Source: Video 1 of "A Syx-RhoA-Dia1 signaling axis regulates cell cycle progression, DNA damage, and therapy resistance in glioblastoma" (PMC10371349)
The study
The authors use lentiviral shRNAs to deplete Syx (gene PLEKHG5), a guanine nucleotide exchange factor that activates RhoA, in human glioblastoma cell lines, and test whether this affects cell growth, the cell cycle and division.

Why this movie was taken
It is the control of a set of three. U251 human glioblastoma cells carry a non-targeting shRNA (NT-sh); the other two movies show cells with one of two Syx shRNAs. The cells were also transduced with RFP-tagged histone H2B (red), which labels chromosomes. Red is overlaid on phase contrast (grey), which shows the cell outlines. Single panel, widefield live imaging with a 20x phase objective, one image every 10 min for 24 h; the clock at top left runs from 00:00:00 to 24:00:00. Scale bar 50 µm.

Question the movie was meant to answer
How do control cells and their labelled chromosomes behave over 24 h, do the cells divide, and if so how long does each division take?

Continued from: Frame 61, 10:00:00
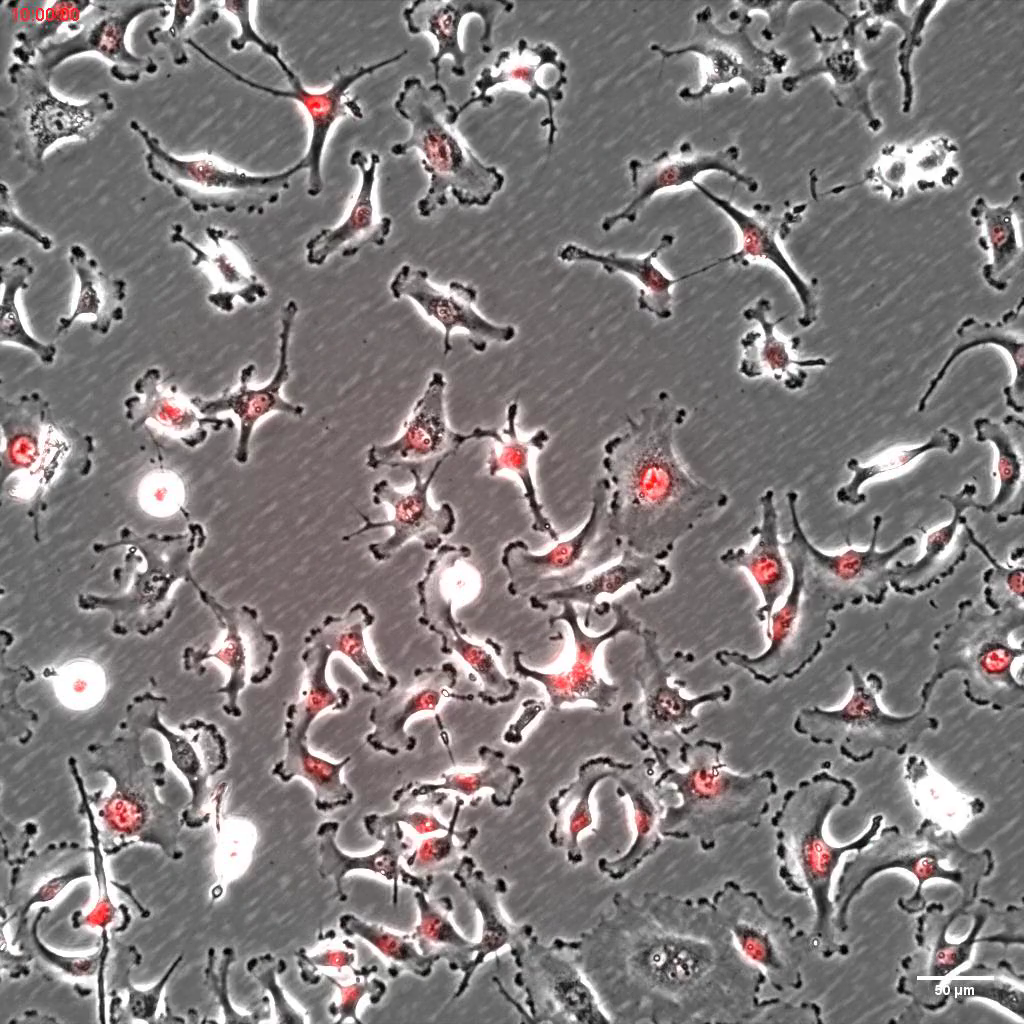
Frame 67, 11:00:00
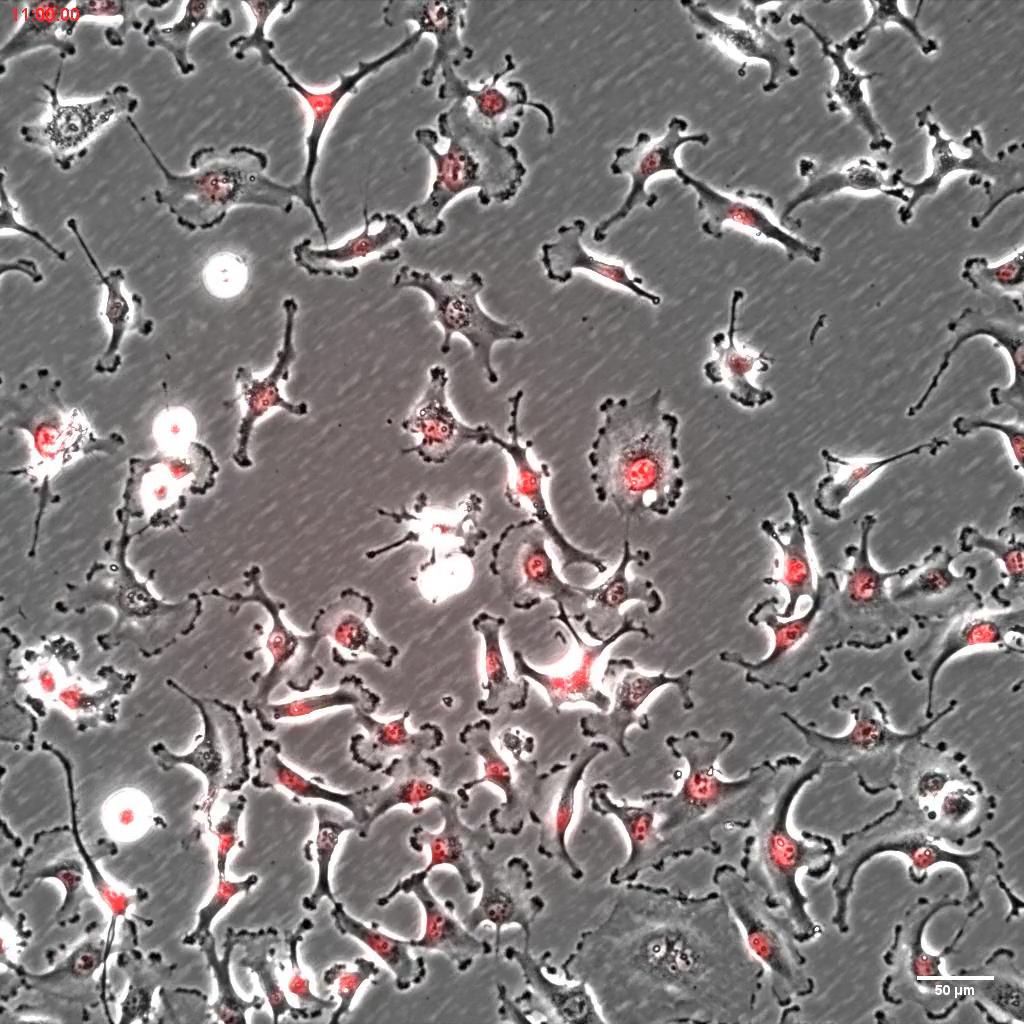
Mitosis keeps turning over. Both left-hand balls, including the former star-shaped cell, confirm that they were still before anaphase. Their H2B is a single mass at 10:10, but the bodies stretch or become two-lobed by 10:20, and separate H2B masses are clear by 10:30 to 10:40. The lower cell blebs at 10:40 and is a respreading pair by 11:00. That gives about 50 min from ball to furrow for the star-shaped cell. The wait before anaphase followed by rapid splitting fits checkpoint release: in animal cells generally, APC/C then frees separase to cut cohesin.

The stretched lower-left, blebbing upper-right and lower-right cells now each yield two flattening daughters, supporting those earlier readings. The central ball becomes two-lobed only at 10:50.

New cells enter too. A flat lower-left cell with strong H2B contracts at 10:20 and is a ball by 10:30, its H2B compacted but unseparated at 11:00. The upper neighbour of the left-hand pair and a cell farther up also round by about 10:40.

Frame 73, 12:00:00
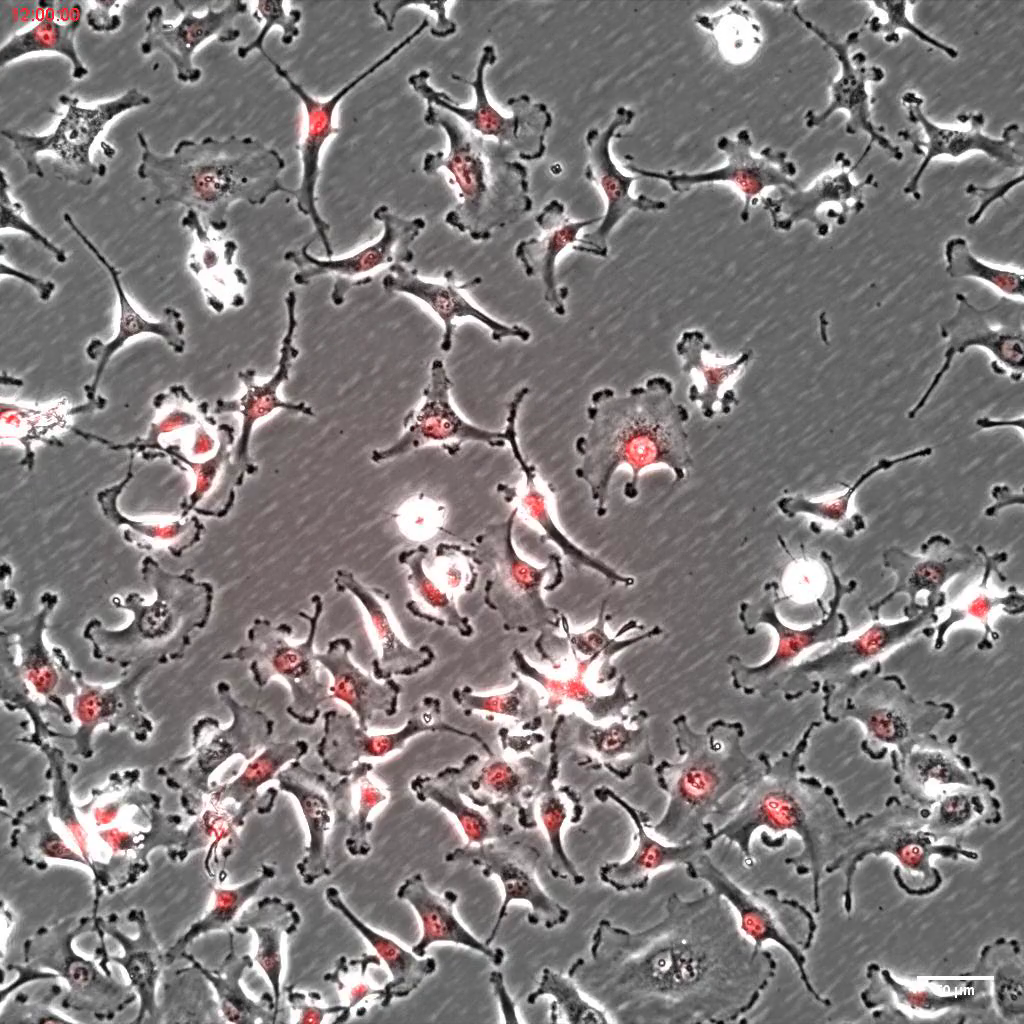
Four control cells divide in this hour, confirming that the late rounders were waiting before anaphase. The lower-left ball with strong H2B is two-lobed by 11:10, about 40 min after rounding, and by 12:00 its daughters are respreading with separate H2B masses. The unlabelled-looking ball farther up furrows at 11:20, stretches at 11:40 and blebs while reattaching. The left-hand pair's upper neighbour and the central two-lobed cell also now show two H2B masses each.

Replacements keep entering. A flat cell near the top is a ball by 11:10 and two-lobed by 11:40, about 30 min, near the fast end so far. A right-hand cell with strong H2B rounds by 11:40 and remains undivided. The spiky bright cell beside the central pair becomes a smooth ball trailing fine fibres, so it is probably entering mitosis too, rather than dying.

The left-hand daughters separate into crescents facing each other. Nearby, an interphase cell extends a long tail and retracts it by about 11:50, probably through rear actomyosin contraction.

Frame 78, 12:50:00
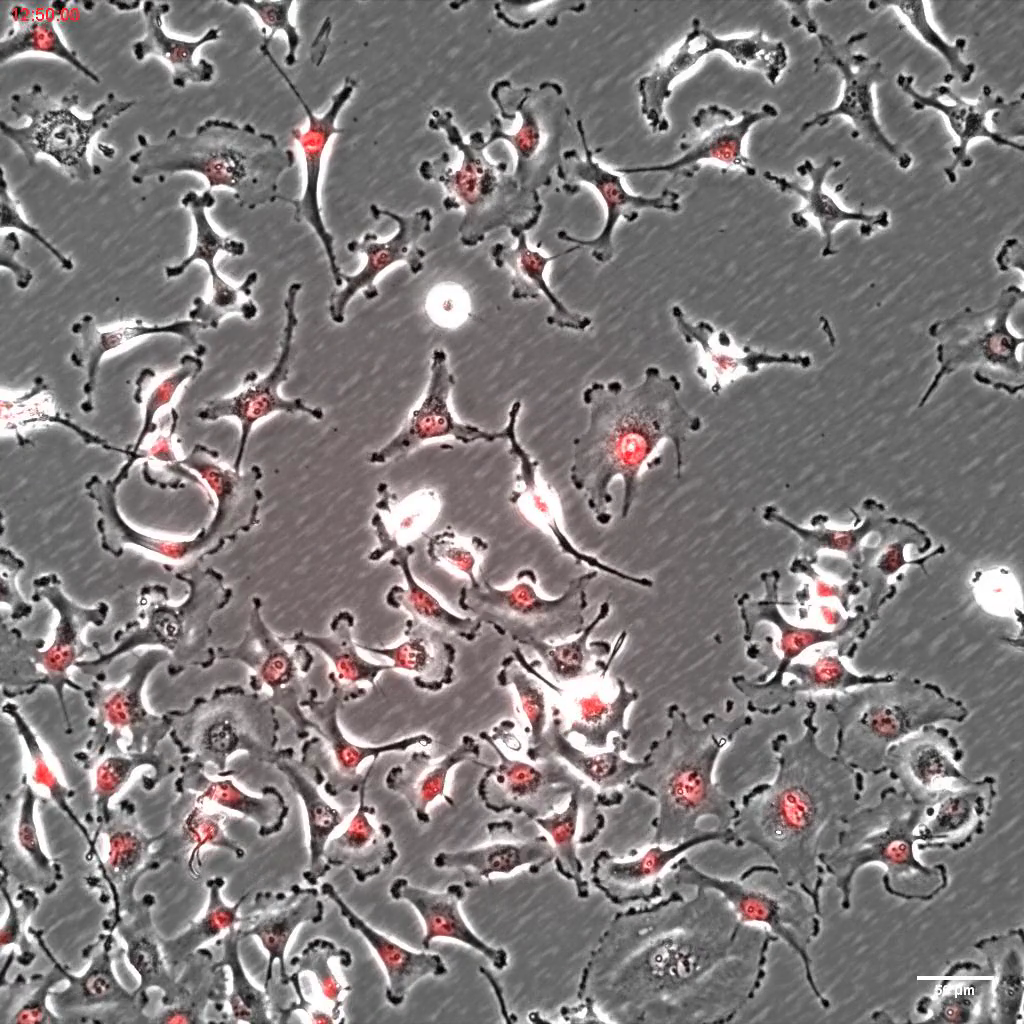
Cells both leave and enter mitosis in this interval. The right-hand ball, round since about 11:40, is still spherical at 12:10, stretches by 12:20 and shows two H2B masses by 12:40 to 12:50. Separation thus comes roughly 1 h after rounding, with most of that time spent before the shape change, again fitting a checkpoint-limited wait. The upper-left blebbing pair, the top cell and the earlier left-hand daughters flatten again.

Above centre, a flat cell draws in its arms by 12:20 and is a ball by 12:30; its small, compact H2B at 12:50 suggests early mitosis. A star-shaped cell at the right edge also rounds by about 12:40.

The central ball is harder to read. It becomes oval from 12:20 and ruffles along one side, but I see no furrow or separate H2B masses, so late division or re-adhesion without division both remain possible.

An upper-left crawler retracts its tail, thickens near 12:30 and respreads, probably only a transient contraction.

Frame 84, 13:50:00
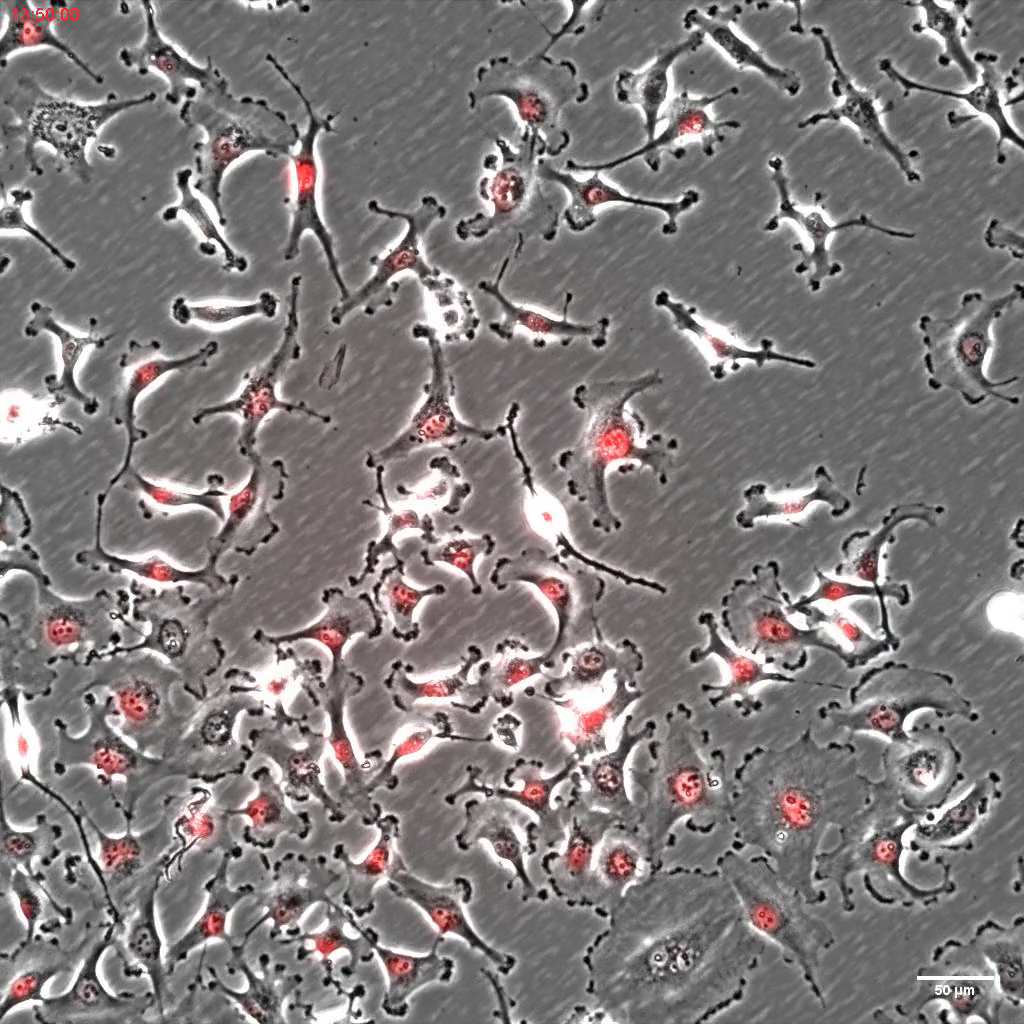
Most control cells in mitosis are now finishing it and reattaching. The central ball I could not read did divide: it becomes lobed by 13:00 and spreads from 13:10 as two adjoining bodies, each with its own H2B mass, so simple re-adhesion is now unlikely.

The ball above centre, round since 12:30, is two-lobed at 13:00, about 30 min later. It looks compact again at 13:10 and then blebs heavily. By 13:50 two rounded lobes sit in a ruffling body, probably two respreading daughters, although weak H2B leaves failed cytokinesis possible. The right-hand pair separates and flattens.

The right-edge cell divides too. It is a sphere with a single compact H2B mass through 13:20 and is two-lobed at 13:30, its outer half passing out of view, so ball to furrow takes about 40 to 50 min. At 13:50 the half still in view remains rounded. A flat cell left of centre contracts at 13:40 and has compact H2B at 13:50, and a left-edge cell also rounds; both are probably entering mitosis.

An H2B-positive crawler near the centre thickens at 13:10 but respreads without dividing.

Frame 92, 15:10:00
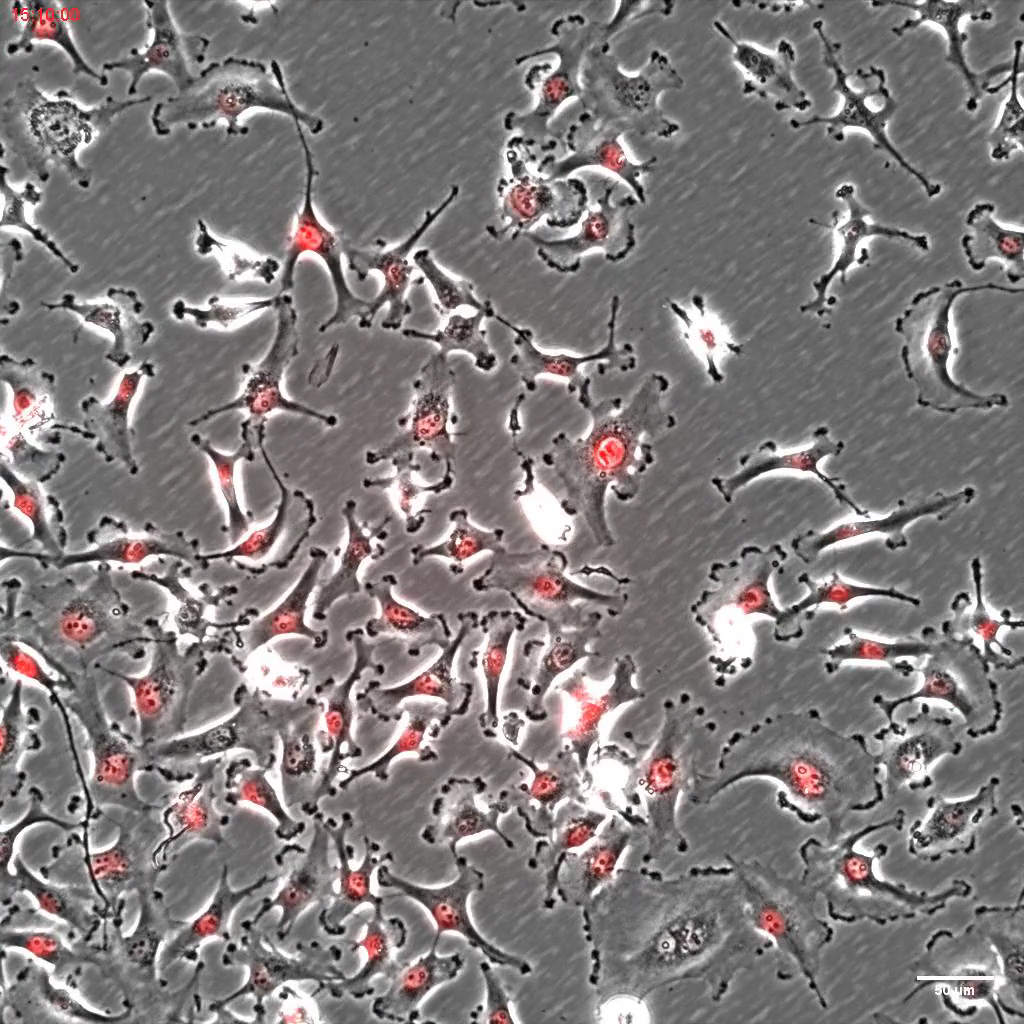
The control cells run another round of mitosis. The cell left of centre, contracted at 13:50, was indeed entering mitosis: it is a sphere with compact H2B from about 14:20 to 14:40, holds two H2B masses in a stretching body by 15:00 and is lobed and knobbly by 15:10, probably blebbing during cytokinesis. Near the centre, a spindle cell with two long processes becomes a ball by 14:20 and is two-lobed by 14:50, leaving a beaded remnant of one process behind. A right-hand cell, a ball by 14:10, and a cell just below the bright central mass, a ball by 14:20, also furrow by 14:50. All four thus spend roughly 30 to 40 min round before changing shape, again fitting a wait for anaphase.

The lobed pair above centre now forms two flat bodies with separate nuclei, making failed cytokinesis less likely. The left-edge cell yields two spreading daughters. Of the right-edge pair, the daughter in view blebs at 14:00 and respreads around its H2B-positive nucleus by about 14:50, roughly 2 h after rounding.

A cell right of centre with compact H2B has contracted by 15:10, possibly entering next, while an upper-left crawler thickens near 14:30 and re-extends undivided.

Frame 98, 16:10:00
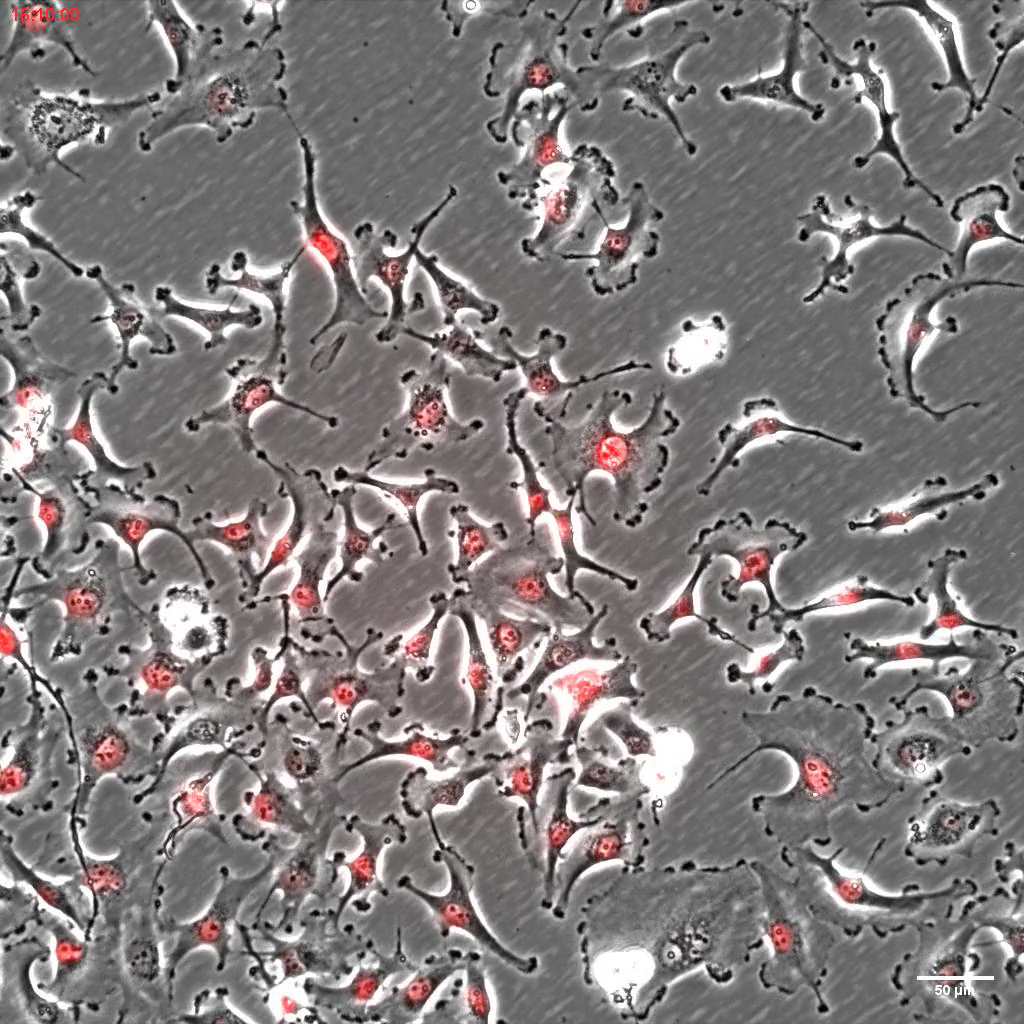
The control cells carry several mitoses through to separation, and the central spindle cell suggests how adhesive remnants shape the daughters. Its elongated ball holds two H2B masses by 15:30; by 16:10 one daughter has a long process along the beaded strand left during rounding, and the other reaches into the opposite remnant. Retraction fibres probably kept adhesion sites that guided respreading, so the pair largely recovers the mother's spindle outline, as daughters do in other cultured cells [PMC7614879].

The right-hand cell separates its H2B by about 15:20 and its daughters crawl apart by 16:00. The blebbing cell left of centre also gives a respreading pair.

The contracted cell right of centre was indeed entering mitosis: it is a ball by 15:20, furrows at 15:50 and is lobed at 16:10. A left-hand cell keeps the same schedule. A flat cell near the bright central mass loses its nucleolar holes, is a ball with compact H2B by 15:30 and is two-lobed at 16:10. Round phases of 30 to 40 min therefore recur, though glare hides anaphase in these three. At the bottom, beside the giant flat cell, an unlabelled ball stretches around two dark masses, probably separated chromosomes, at 15:30 and stays bright and two-lobed to 16:10.

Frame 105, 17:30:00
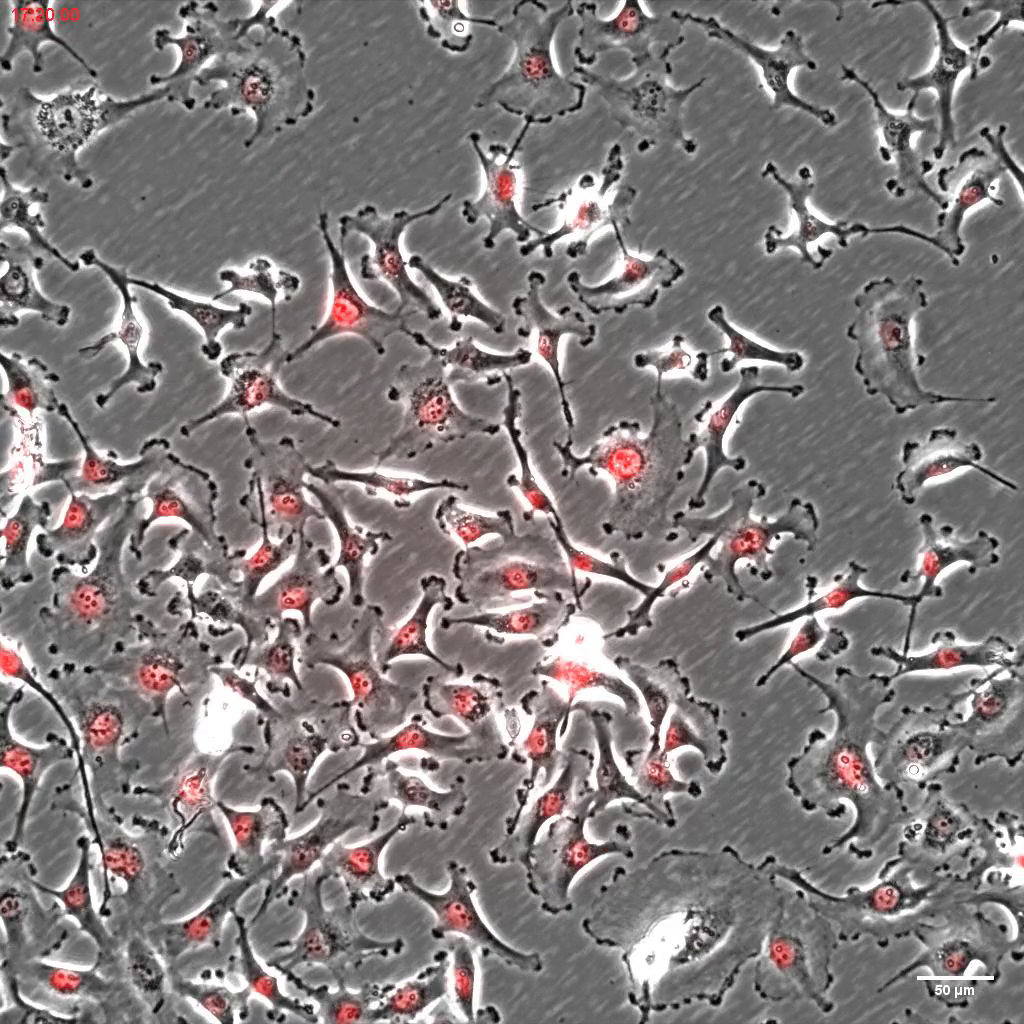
The three lobed cells I left open have divided, confirming that their rounding was mitosis. The right-of-centre ball blebs until about 16:30, then forms two respreading daughters by 17:00, about 100 min after rounding. The left-hand cell and the one beside the bright central mass also flatten into pairs, the latter with two separate H2B-positive nuclei.

Two more cells enter. A weakly labelled crescent cell at lower left is a ball by 16:40 and stretches at 17:20, probably in anaphase after the usual 40 min wait. A cell just above the central mass rounds by about 17:10. By contrast, the two-lobed body beside the giant flat cell at lower right is slow to reattach: it stays bright and its lobes press together, then it draws out by 17:10 to 17:30, nearly 2 h after it furrowed. Slow mitotic exit or a delayed final cut could explain this.

The former spindle cell's daughters move their nuclei apart, from roughly 25 to 50 µm, along the mother's axis. At right, an interphase spindle cell collapses by 16:30 and respreads as a fan, probably contraction resetting its polarity.

